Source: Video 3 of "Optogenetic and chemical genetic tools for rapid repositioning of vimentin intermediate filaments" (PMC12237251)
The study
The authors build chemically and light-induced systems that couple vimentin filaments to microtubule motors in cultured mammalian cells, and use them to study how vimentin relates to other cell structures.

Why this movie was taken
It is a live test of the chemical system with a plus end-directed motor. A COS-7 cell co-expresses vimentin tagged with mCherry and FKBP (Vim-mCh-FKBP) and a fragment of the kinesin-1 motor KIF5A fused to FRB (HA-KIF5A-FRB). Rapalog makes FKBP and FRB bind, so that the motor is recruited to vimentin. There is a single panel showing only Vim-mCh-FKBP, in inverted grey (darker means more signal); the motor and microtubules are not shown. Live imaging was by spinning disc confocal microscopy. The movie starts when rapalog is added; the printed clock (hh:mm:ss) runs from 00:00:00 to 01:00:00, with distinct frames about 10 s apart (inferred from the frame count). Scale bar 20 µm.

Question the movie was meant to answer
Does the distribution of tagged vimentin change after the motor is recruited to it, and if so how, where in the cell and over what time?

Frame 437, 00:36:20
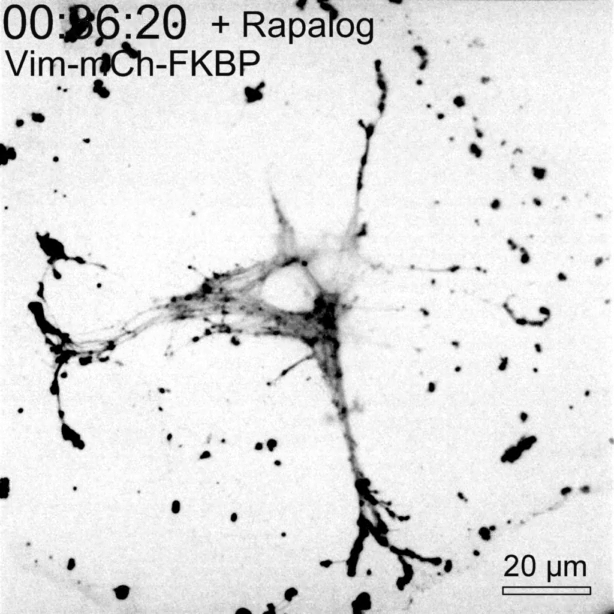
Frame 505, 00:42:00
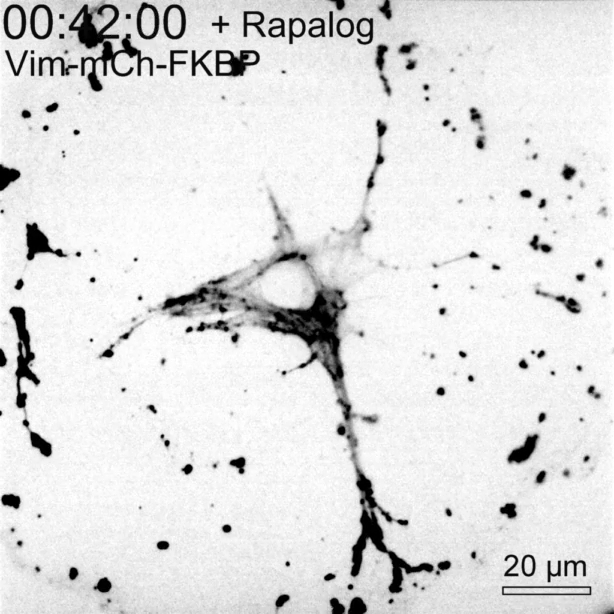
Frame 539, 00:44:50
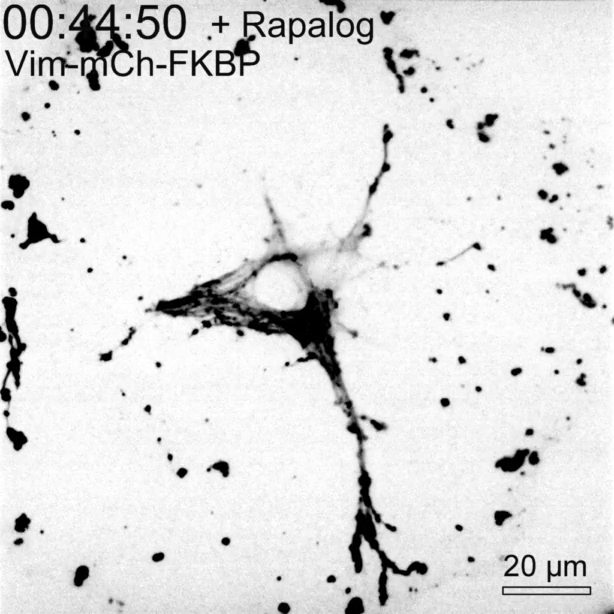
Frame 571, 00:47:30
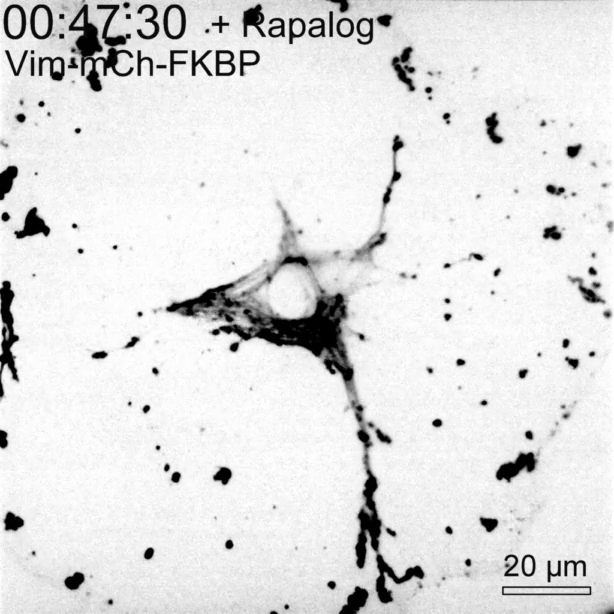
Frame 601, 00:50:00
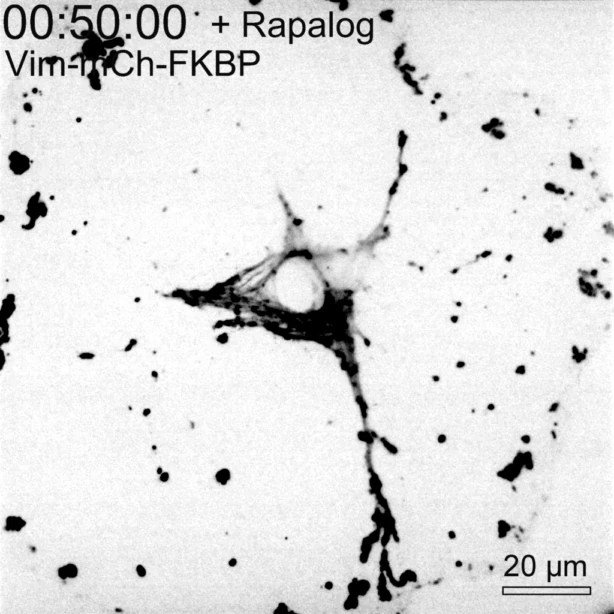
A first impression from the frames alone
Several core structures switch from extended to compacting together at about 42–47 min. Seen: between the 42:50 and 44:30 frames the core becomes much denser after looking diffuse since about 30 min. By 44:50 the thread beyond the left arm has beaded and parted. By 46:20–47:30 a side spur that had stuck straight out for half an hour has folded into the bundle, and loose strands under the left arm have joined the core. The notes treat these as separate events, but their near-coincidence suggests one cause. Inference: outward force on core-bound vimentin may have fallen, for example because peripheral clumps carried most of the motor away, or because loss of the left bundle and the upper-right cable break at about 39–42 min released tension. Dynein or actomyosin could then gather the slack. A focus shift could explain the darkening, but not the folding.

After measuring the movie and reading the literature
No clear coordinated tightening of the vimentin core
The vimentin cage around the nucleus does darken at 43–45 minutes and one side strand folds in just after, but other breakages came minutes earlier, the cage outline does not shrink suddenly and many detached clumps darken too, so a single coordinated switch is not supported, and whether the darkening is optical or real is not settled.

When kinesin-1 is tied to vimentin, the network is torn apart: pieces leave for the edge and a residual cage stays around the nucleus. The first reader proposed that this cage switches, at 42–47 min, from extended to compacting. First, what could not be tested: there is no z-stack, motor channel or inhibitor, so neither focus nor loss of force can be shown directly.

In this one cell, two of the four named events fall in the window. The cage darkens from mean about 150 to 177 between 43 and 45 min, and the spur's reach falls from 7.3 to 0.6 µm between 43 and 47 min, ending as a hook. But the left strand had already parted by about 40 min, the spur had already lost its tip at 38–39, and the left arm withdraws only at about 54. The joining of loose strands was not measured.

A compacting cage should shrink. At low threshold its area goes 579 to 602 µm² across the darkening, inside a slow fall from 642 (36 min) to 492 (52 min).

Detached clumps, which have no filament link to the cage, give a second test. From 42.8 to 45.0 min, 40 of 50 brighten by more than 5%, including 22 of 28 that lie over 27 µm away, with background unchanged. Core and clump brightness also co-vary with the step removed (r=0.68). That suggests an optical or cell-height contribution.

The same tests also went against a purely optical reading. Left-side clumps do not brighten (x1.03, n=13) although the left arm does. Blurring a sharp frame enough to dim clumps by 15% dims the core by only 2%, whereas a uniform signal loss would dim both. Clump sharpness relaxes by 47.5 min while the core stays dark, and the co-variation is gone after 48 min. I therefore leave the cause open, at roughly even odds, and some real densification is likely enough to keep.

What is left is piecemeal fraying with slow collapse toward the nucleus. Video 2, the one comparable movie, shows slow collapse without a step. The paper already describes tug-of-war in both movies with central accumulation, shows the outcome in Figs. 1 and 3, calls the cage hard to pull apart, and in review proposes that removing filaments to the periphery lets the rest collapse. New is only strand timing in a single cell. A coordinated force release remains possible, about 20%, but rests on one event.

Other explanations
A) Coordinated release of outward force, then gathering of slack by dynein or actomyosin: about 20%. For: spur fold overlaps the darkening, dense core persists, blur test leaves room for real densification. Against: left strand and spur tip went 3–5 min earlier; no area step; little recoil of the left stump; unconnected clumps brighten too.
B) Pure lateral defocus recovery: unlikely for the core (blur test). Axial signal change or tilt remains possible.
C) Global display-gain change: under 5%. Background constant, left clumps unchanged.
D) Local densification at the core, unrelated to a coordinated switch, with separate merging or approach of right-side clumps to the focal plane: about 25–30%, not excluded.
E) Nuclear squeezing: oval area 75–91 µm² with no step; not supported.

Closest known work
PMC12237251 (opened; the source, and the only paper opened): same construct and movie, reports tug-of-war and central collapse, and proposes that peripheral removal lets the rest collapse. Left over: only the timing of single strands in one cell. Abstracts only, not opened: PMC8741771 (keratin network tension) and PMC3376126 (withaferin A perinuclear vimentin aggregates; drug, not motor). The six searches returned no other paper on recruited kinesin pulling vimentin; this does not show that none exists.

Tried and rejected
My first reading, that darkening is mostly focus, was weakened by a check (blur test; left clumps flat; r about −0.14 after 48 min) and is no longer claimed. Video 2's r=0.01 is a weak control because its core brightness hardly varies. Connected-component core area jumps when the lower cable tree attaches; replaced by fixed-window areas. Spur tracers in checks were confused by beads and other branches; even in a check the two thresholds differ (8.0–12.0 against 4.3–9.5 µm at 33–37 min; 7.3 against 4.4 µm at 43), agreeing only on loss by 47 min. Long chained clump index drifts by selection of dim clumps; not used. Fixed boxes in the oval follow cell drift; not used. Upper-right cable gap viewed, not quantified.

